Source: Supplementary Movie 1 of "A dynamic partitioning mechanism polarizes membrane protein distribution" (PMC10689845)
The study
The authors film fluorescently tagged membrane proteins in living Dictyostelium cells, and in some mammalian cells, to ask how different classes of membrane protein are distributed over the plasma membrane while signalling is active.

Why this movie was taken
It is part of the basic description of PKBR1, an Akt/SGK-related kinase anchored to the membrane by an N-terminal myristoyl group. Dictyostelium cells co-express PKBR1-KikGR and PHCrac-mCherry, a biosensor for the lipid PIP3, which the authors use as a marker of membrane where the signalling network is activated. For this type of recording cells were electrofused into giant cells and imaged at the substrate-attached (ventral) surface; no drug is mentioned. Left: PKBR1. Middle: PIP3 sensor. Both appear as inverted greyscale (darker means more signal). Right: merge, PKBR1 green, PIP3 magenta. One frame every 7 s; the clock (mm:ss, top right) runs from 00:00 to 17:23. Scale bar 10 µm. Whether this file is confocal or TIRF is not stated.

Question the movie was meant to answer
How is PKBR1 distributed on the ventral membrane over time, and how does this relate, if at all, to the PIP3 signal?

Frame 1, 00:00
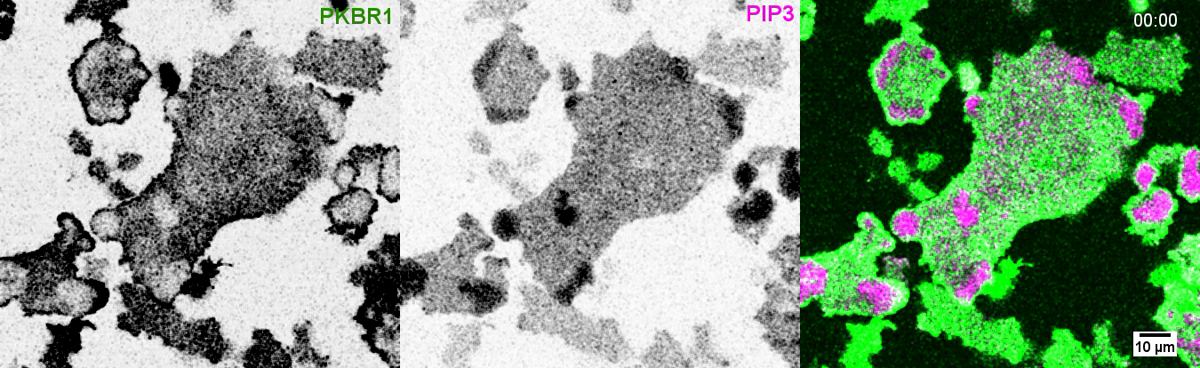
The giant Dictyostelium cell, made by electrofusion, spreads a broad ventral membrane on which its Ras/PI3K signalling network can switch on locally, with no chemoattractant mentioned. In other work on these cells, PI3K makes PIP3 in activated, front-like patches while PTEN keeps the surrounding back-like membrane low in PIP3; such patches can start, spread as waves and die out, driving actin-rich protrusions. PHCrac shuttles from cytosol to PIP3, so it reports where the network is on. PKBR1 is held differently: its myristoyl anchor keeps it on membrane without binding PIP3, although it is a kinase classically activated at the front. The experiment asks whether a lipid-anchored protein stays uniform or redistributes as patches come and go.

At this moment the network is already active at several separate sites. The giant cell carries PIP3 patches along its margin and one inside its narrower lower part, while most of its base is quiescent. PKBR1 covers that quiescent membrane but is visibly weaker within the interior patch, and the small PIP3-rich cells alongside keep PKBR1 mainly at their rims. Because the sensor is strong there, lifted membrane is an unlikely explanation; PKBR1 seems locally depleted. One frame cannot show whether this depletion follows the patches, or how it arises.

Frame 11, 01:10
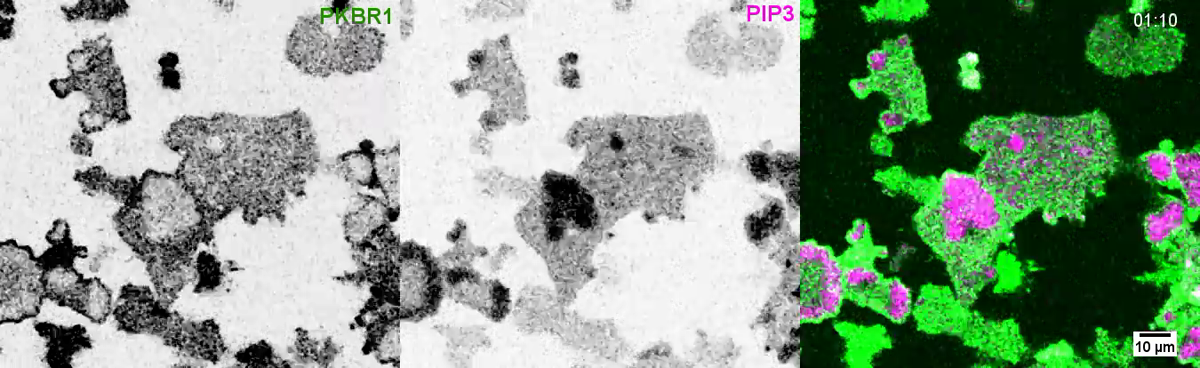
The giant cell's signalling network ignites at some sites while it shuts down at others, and PKBR1 follows with the opposite pattern. The interior PIP3 patch grows steadily from roughly 10 µm to about 20 µm across, about tripling its area, and reaches the nearby cell margin, probably because Ras/PI3K positive feedback recruits neighbouring quiescent membrane. The PKBR1-poor zone widens with it, so the depletion suggested earlier does track activation.

Meanwhile the patches along the upper and outer margin die within about 35 s. As they vanish, the upper edge withdraws by more than 15 µm, taking with it the membrane that carried them. PKBR1 no longer shows a pale zone at the new edge, but this cannot test whether exclusion is reversible. A new small PIP3 focus then lights up inside the broad upper part, and by now it too has a PKBR1 gap.

PKBR1 could be leaving for the cytosol, or moving laterally and being held better in back-state membrane. These frames cannot separate the two, nor show that PIP3 itself causes the exclusion.

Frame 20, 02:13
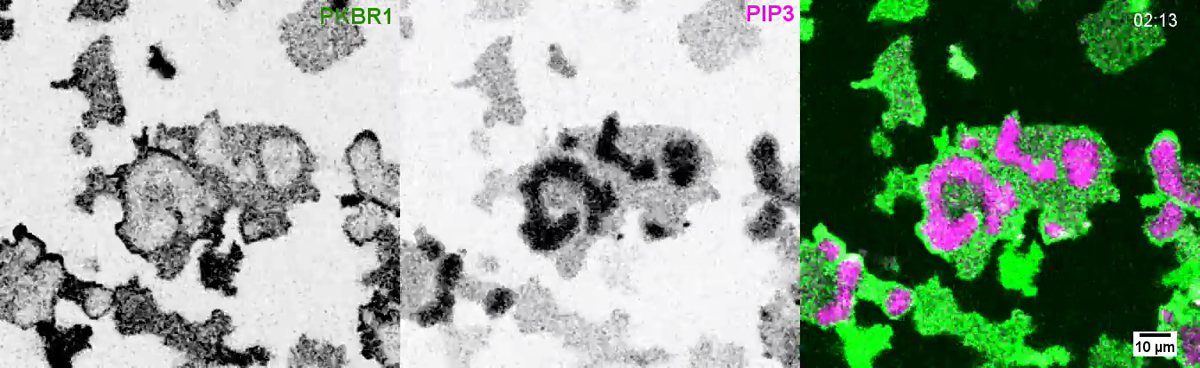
The interior patch has become an expanding excitable wave: its front keeps recruiting quiescent membrane while its oldest, central membrane shuts off. PIP3 falls first in the core, leaving a widening, incomplete ring that advances several micrometres per minute, probably because delayed inhibition and PTEN-driven PIP3 breakdown follow the positive feedback. By the end, one free end of the ring hooks inward, suggesting that the core is becoming excitable again.

PKBR1 stays low in this core after PIP3 has dropped, and only partly returns there by 02:13, so its recovery lags. This weakens the idea that PIP3 alone excludes it moment by moment; slow return by diffusion or rebinding, or a lingering membrane state, would fit.

In the broad part, two foci grow, one into a band reaching the upper margin, and both open PKBR1 gaps. The cell bulges beside the ring as its narrow tail shortens, consistent with wave-driven protrusion.

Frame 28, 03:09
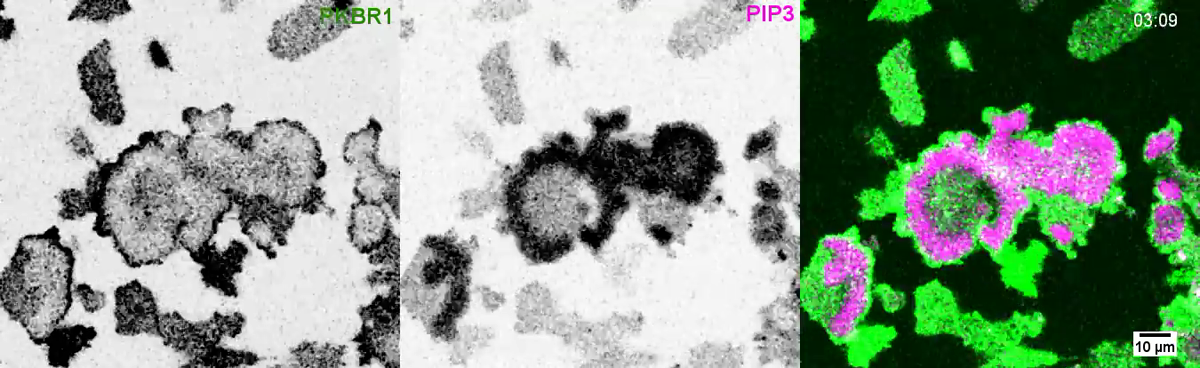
The broad part of the giant cell switches almost wholly to the activated state as its separate waves join. Its two PIP3 sites merge by about 02:34 and spread through most of the membrane, and by 03:02 they meet the expanding ring. PKBR1, squeezed into a narrowing strip between the advancing fronts, fades there as they meet and persists mainly at the rim and in the small lower region still low in PIP3. Uniting foci fit a spreading excitable state, though the strip could also include a border between apposed cells.

Behind the ring, the core enlarges and PKBR1 visibly recovers in its oldest part, supporting slow but reversible exclusion. Just inside the ring's inner edge, both signals are low. PIP3 clearing before PKBR1 returns could contribute, but the sensor there drops below its level in quiescent membrane, so the base is probably also locally lifted or its cytosol displaced. The ring's hooked end shrinks to a spot and fades, so my suggestion of renewed excitability in the core was premature.

The margins round outward over the waves as the tail is absorbed, probably through actin-driven spreading.

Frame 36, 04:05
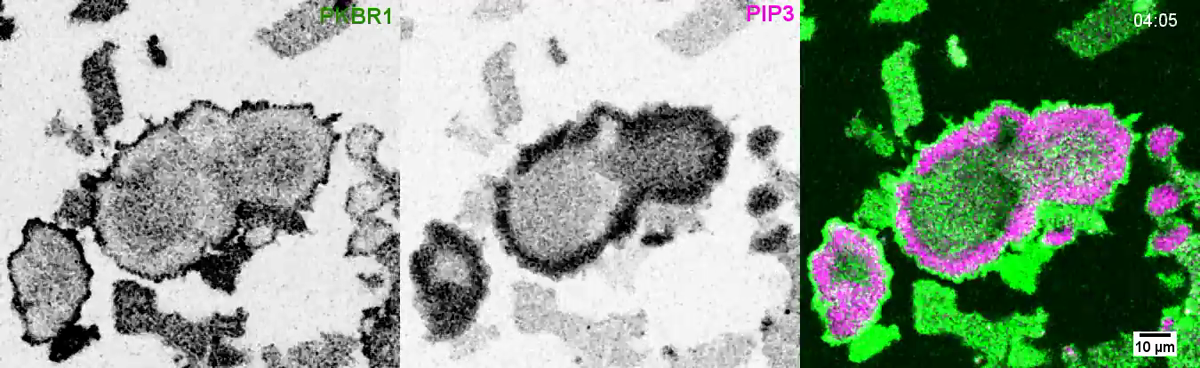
The giant cell's activated state moves out to its periphery as the membrane behind the colliding waves shuts down. Where the ring met the broad part's wave, PIP3 fades from about 03:15 and is gone by about 03:50, rather than either front crossing over. This is mutual annihilation, expected if each front runs into membrane the other has just left refractory. By 04:05 a PIP3 band lines most of the margin, while the broad part's interior is only partly dimmed, lagging behind the older core. The band rides the advancing edge, lobes and clefts fill in, and the outline rounds into an oval, probably through actin-driven spreading.

PKBR1 now fills much of the old core and begins to return in the broad part's centre. Freshly deactivated zones, including a pocket near the upper margin, lack both signals. The sensor and PKBR1 are reduced there by similar fractions relative to the quiescent core, so lifted membrane or displaced cytosol may account for much of what looks like lagging PKBR1 return.

The low-PIP3 lower region stays PKBR1-rich beside the band. It was continuous with the broad part before the waves closed in, so it is probably the giant cell's own quiescent fringe. Its PKBR1 grows denser as it is squeezed, through crowding or folding.

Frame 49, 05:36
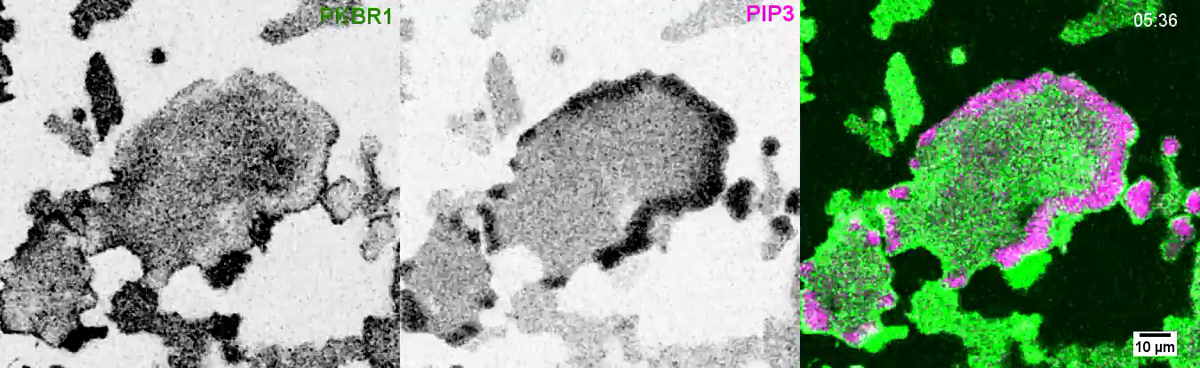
The giant cell's network finishes shutting down across its base, and activity survives only as a band pinned to the edge. PIP3 in the broad part's interior drains to the level of the old core by about 05:08. The margin band then breaks up along the lower left, where the edge indents, but persists along the upper side, which has advanced about 10 µm, and along the outer side, which has held its position. This is consistent with front-state membrane driving actin-rich spreading, and its loss letting the edge withdraw, although PIP3 alone does not guarantee advance. The small neighbouring cell follows a similar course, its PIP3 ring fragmenting into spots as PKBR1 refills its base.

PKBR1 now covers most of the quiescent base but stays weak under the band. A pale zone just inside the lower band lacks both signals; the sensor is again well below its quiescent level, so slow PKBR1 return cannot be told from lifted membrane there. In the broad centre, PKBR1 rose while PIP3 was only partly lowered and became strongest there, so any lag is not uniform. Return may begin before activation fully ends, or PKBR1 may be concentrated there from the surrounding membrane.

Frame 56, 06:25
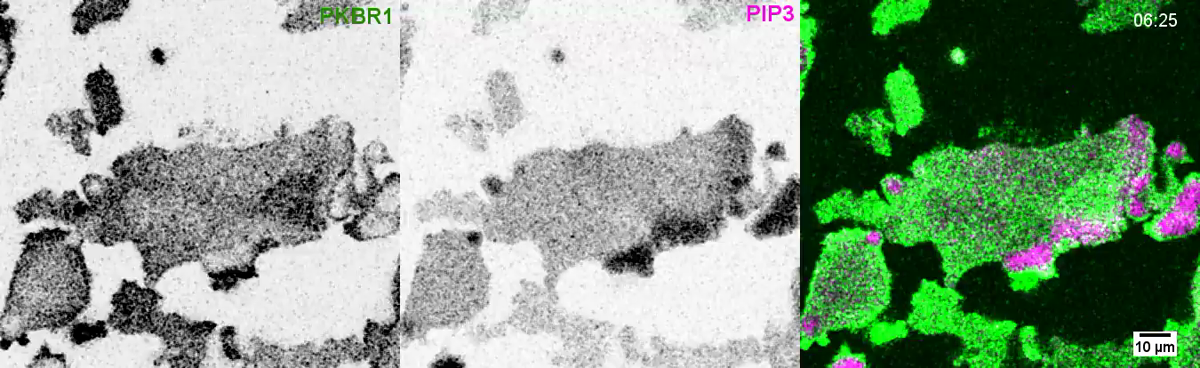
The giant cell's upper margin switches from front to back state and retracts, leaving signalling activity on its outer and lower sides. The PIP3 band breaks at the apex by 05:43, thins by 05:50 and is essentially gone by 06:04. The edge scallops as the band goes, then pulls back about 20 µm in all, fastest after 06:04, when it moves at nearly 1 µm per second. PIP3 loss therefore leads the main withdrawal, as expected if Ras/PI3K shutdown ends actin-driven support and lets cortical tension, probably from myosin II, pull the edge in. Fibres and PKBR1-positive remnants left on the substrate suggest that adhesions held some membrane back.

The outer edge still advances under its weakening band. PKBR1 remains low beneath the band and is strongest in the quiescent membrane just behind it, while the retracting upper zone stays comparatively PKBR1-poor, consistent with lagged return. The pale pocket inside the lower band refills by 06:25. The small neighbour also loses most of its PIP3 spots and contracts.

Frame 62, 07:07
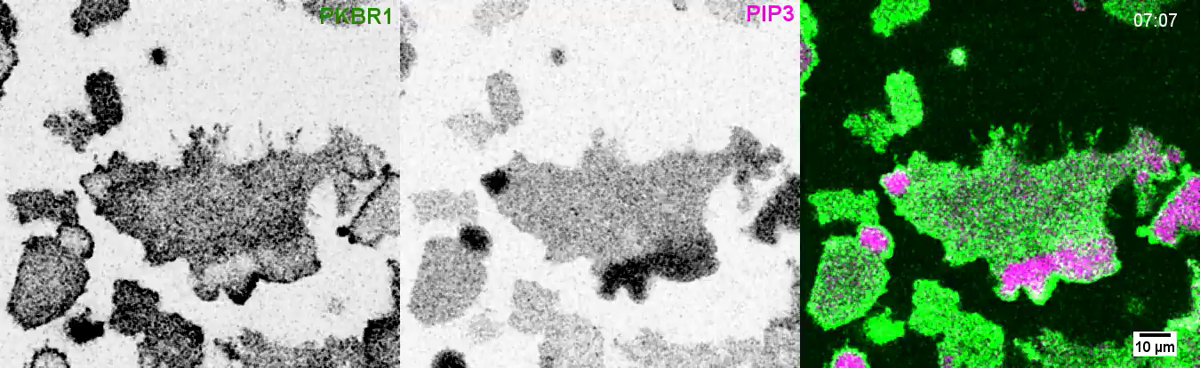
The giant cell concentrates its activity into one protrusive front on its lower side as most of its other margins quiet down. There, two PIP3 patches strengthen and drive lobes outward by roughly 10 µm, then join across the cleft by about 07:00, probably because each recruits the quiescent membrane between them and feeds actin assembly. One lobe pushes onto the small PKBR1-rich cell that has lain against this margin from the start with almost no sensor signal of its own. PIP3 signal spreads across this PKBR1-rich cap, so both signals overlap until the cap shrinks to a rim. The overlap is best explained by one cell's edge sliding over or under the other, so it is not evidence that PKBR1 leaves late.

On the outer side the band's last spots fade, and from 06:46 the margin pulls inward, opening a widening bay; the upper margin draws out more retraction fibres. Again, shutdown precedes withdrawal.

A faint PIP3 rise near the upper margin fades by about 06:53, perhaps a subthreshold focus in still-refractory membrane. Focal activity does grow at the opposite tip and in the neighbouring small cell, each with a PKBR1 gap.

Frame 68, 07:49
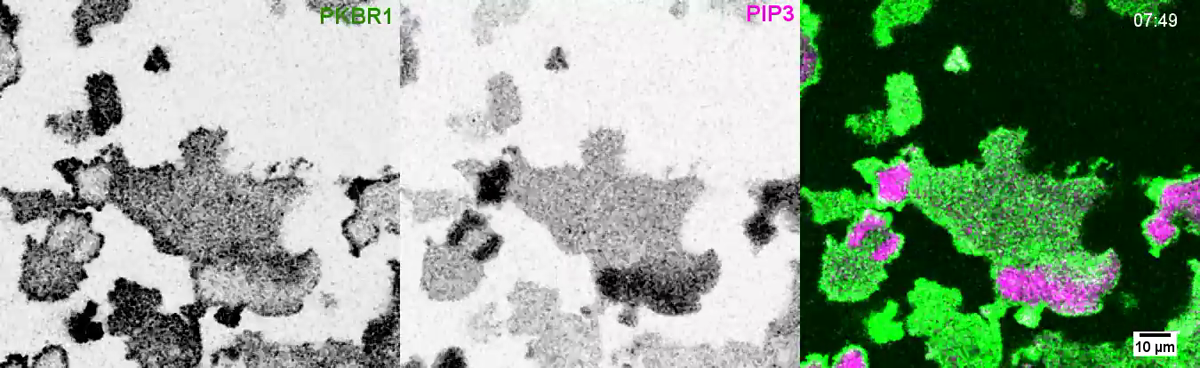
The giant cell now runs one broad travelling front on its lower side and withdraws elsewhere. The outer half of this front advances by about 10 µm. PIP3 follows the moving margin while it falls at the inner edge, where PKBR1 quickly refills an arc of membrane. This looks like a wave with recovery behind it, with the margin probably pushed by actin assembly. The two narrow lobes instead lose PIP3, regain PKBR1 and shrink to small buds as the neighbouring margin advances, so they were not the lasting leading sites I implied.

On the quiescent outer side the bay deepens and the upper arm breaks from its tethered remnants, retreating probably under cortical tension. A PIP3-poor, PKBR1-positive knob on the upper margin persists, perhaps held by adhesions.

At the opposite tip the PIP3 patch enlarges with its PKBR1 gap. In the small neighbour, a compact patch opens into a horseshoe and then two bands within about 40 s, again consistent with a wave shutting off from its core.

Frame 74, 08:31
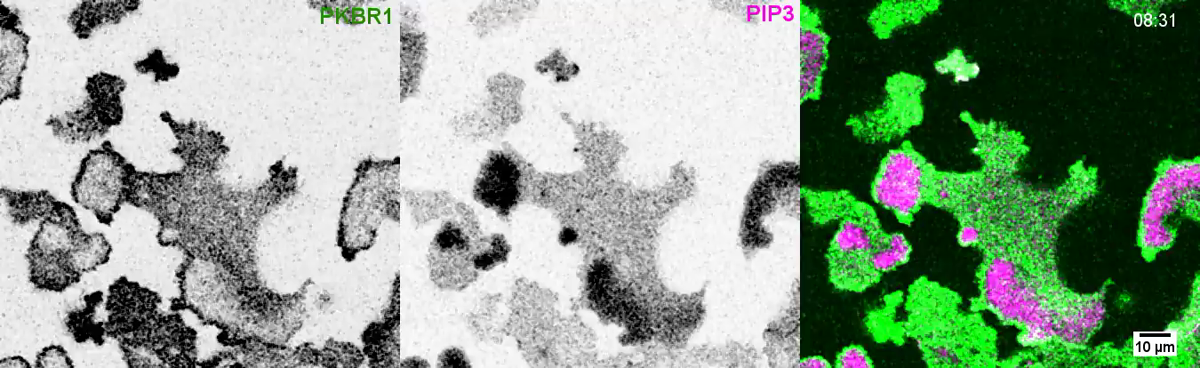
The giant cell's lower front keeps travelling, but its strongest activity shifts from the whole band to one end. PIP3 stays high at the end nearest the cell's waist, and spreads a few micrometres into PKBR1-rich membrane there, displacing PKBR1. It fades along the outer half, where PKBR1 returns from the inner edge. The front still moves outward by several micrometres as the bay behind it enlarges, so wave recovery and rear withdrawal probably go together.

At the opposite tip, the PIP3 patch swells into a rounded lobe about 17 µm across, with PKBR1 left mainly at its rim. The quiescent body narrows between these two active ends, and the upper arms shrink to knobs, one trailing a thin fibre.

On the waist, a tiny PIP3 focus brightens almost in place while the margin retreats past it, leaving it as a bud. This probably shows local activation resisting retraction, although an adhesion could also hold it. In the small neighbour, the two bands reorganise into separate patches.

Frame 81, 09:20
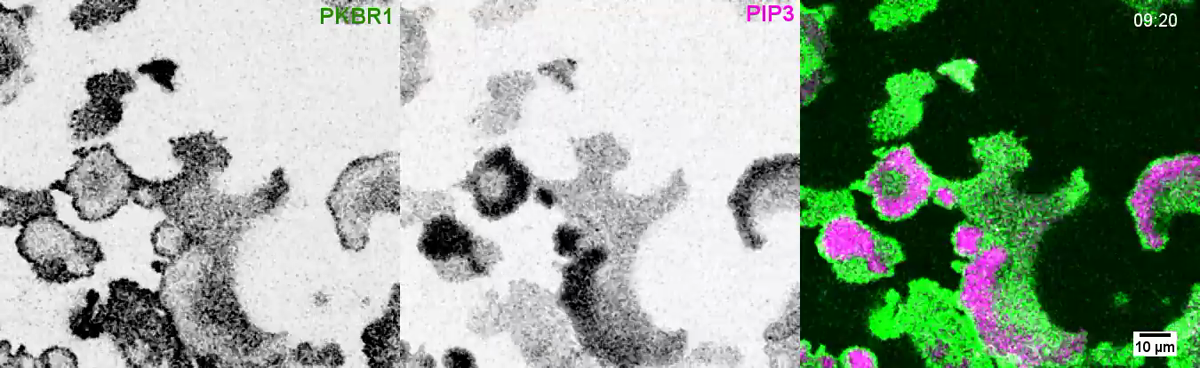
The giant cell's tip lobe now behaves as an excitable patch in its own right. It spreads to nearly 20 µm across, then shuts off from its centre, so the solid PIP3 patch becomes a ring by about 09:06. PKBR1 reappears in the clearing core within tens of seconds. This return closely accompanies PIP3 loss, so the long lag in the earlier, larger wave is not a fixed delay; a smaller depleted area may refill faster.

The lower front turns toward the waist. Its strongest PIP3 follows a margin advancing by several micrometres, while PIP3 clears behind it and fades along the outer half as the bay widens. The waist bud grows to roughly twice its width with its own PKBR1 gap, favouring active protrusion over a merely adhesion-held remnant. Another small focus strengthens on the thinning neck, where the active ends may be pulling apart.

In the small neighbour, PIP3 consolidates into one broad patch that again displaces PKBR1.

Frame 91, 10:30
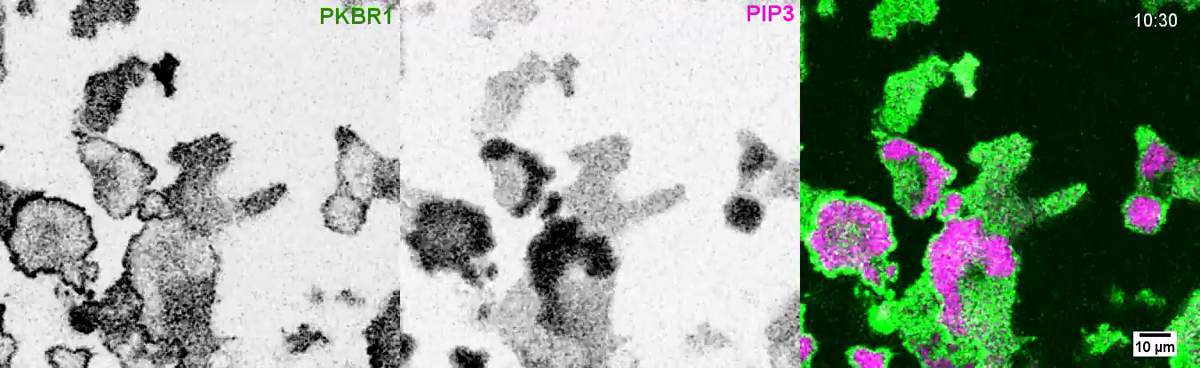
The giant cell's waist bud and lower front join into one activation zone, which then turns into the body. The bud fuses with the front by about 09:34, so both drive the same protrusion. An arm of PIP3 enters quiescent waist membrane and thickens, while the leading margin advances by roughly 8 µm; PKBR1 fades beneath both. The outer horn withdraws and the bay flattens, so by 10:30 the hooked zone nearly spans the narrowed base. The front probably turned inward because the membrane behind the older wave had regained excitability.

The tip lobe's ring opens: PIP3 is lost on the side away from the giant cell and persists as a crescent along the upper and facing margins, with PKBR1 filling the vacated core. The lobe thus becomes polarised, and it may now be a separate cell.

The small neighbour's PIP3 patch spreads over most of its base, which broadens with PKBR1 at its rim; slight central PIP3 dimming hints at recovery. The neck focus dims, then rebrightens, so its strengthening was not steady.

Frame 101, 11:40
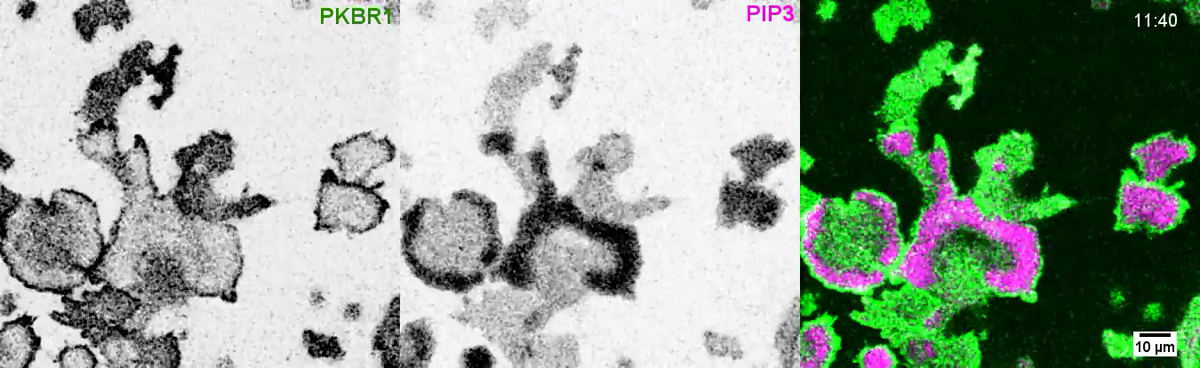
The giant cell's hooked activation zone becomes an outward-travelling arch. As it spreads, PIP3 clears from its inner side and follows both flanks, where the margin advances by roughly 7–9 µm. The lower body withdraws into a narrow tail and the arm of PIP3 there shrinks to a spot, so expansion at the front again accompanies loss at the rear.

PKBR1 returns first in the oldest part of the core, while a zone just inside the arch still lacks both signals. Both are down to roughly a quarter of their levels in the recovered core, as in the pockets behind the earlier large wave. Slow refilling of vacated membrane could contribute, but so could a base that is lifted, or emptied of cytosol, just behind the moving front.

The tip lobe narrows into a PIP3-rich finger whose signal merges with the arch by about 11:19, so my suggestion that it had become separate is weakened, though close apposition remains possible. In the small neighbour, PIP3 does clear from the centre to a marginal ring as PKBR1 refills the core. A focus in the upper knob, visible from about 11:05, persists without spreading, probably because the surrounding membrane is less excitable.

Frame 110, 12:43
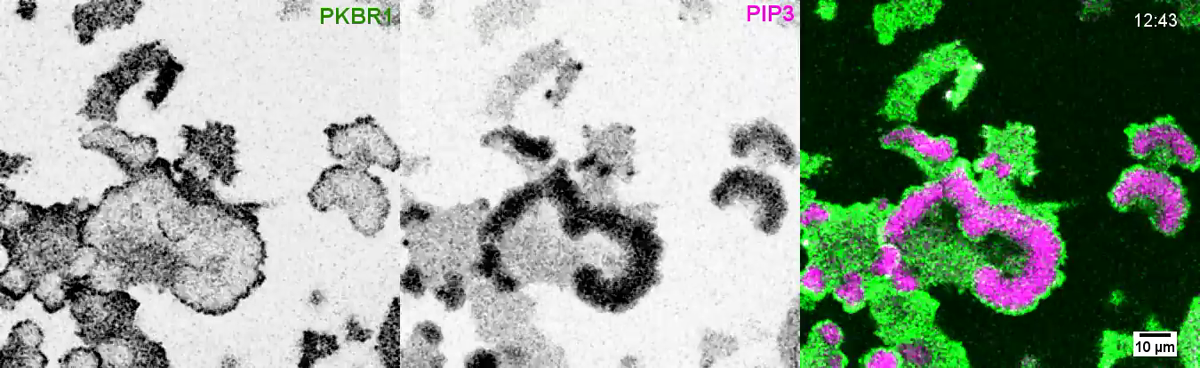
The giant cell's arch is coiling into a hook. Its outer limb advances about 5 µm while its free end curls inward across lower membrane that had regained PKBR1. From about 12:22 the middle of the arch also buckles into the core. Both movements suggest that recovered membrane can be excited again, as in a spiral wave, though the cell's changing shape could help bend the band. The other limb thins and breaks into spots near its lower end.

PKBR1 spreads from its dense patch through the older core, but the pocket inside the hook still lacks both signals. Because sensor and PKBR1 are reduced there alike, delayed PKBR1 return cannot be separated from a lifted base.

The finger's PIP3 parts from the arch by 11:54 and joins the tip lobe's patch by 12:36 as the connecting neck thins, so the merger I described was transient. The small neighbour's ring fragments into marginal buds as PKBR1 fills its base. In the two distant cells, PIP3 patches become crescents while the opposite margin caves in, again coupling local shutdown to retraction.

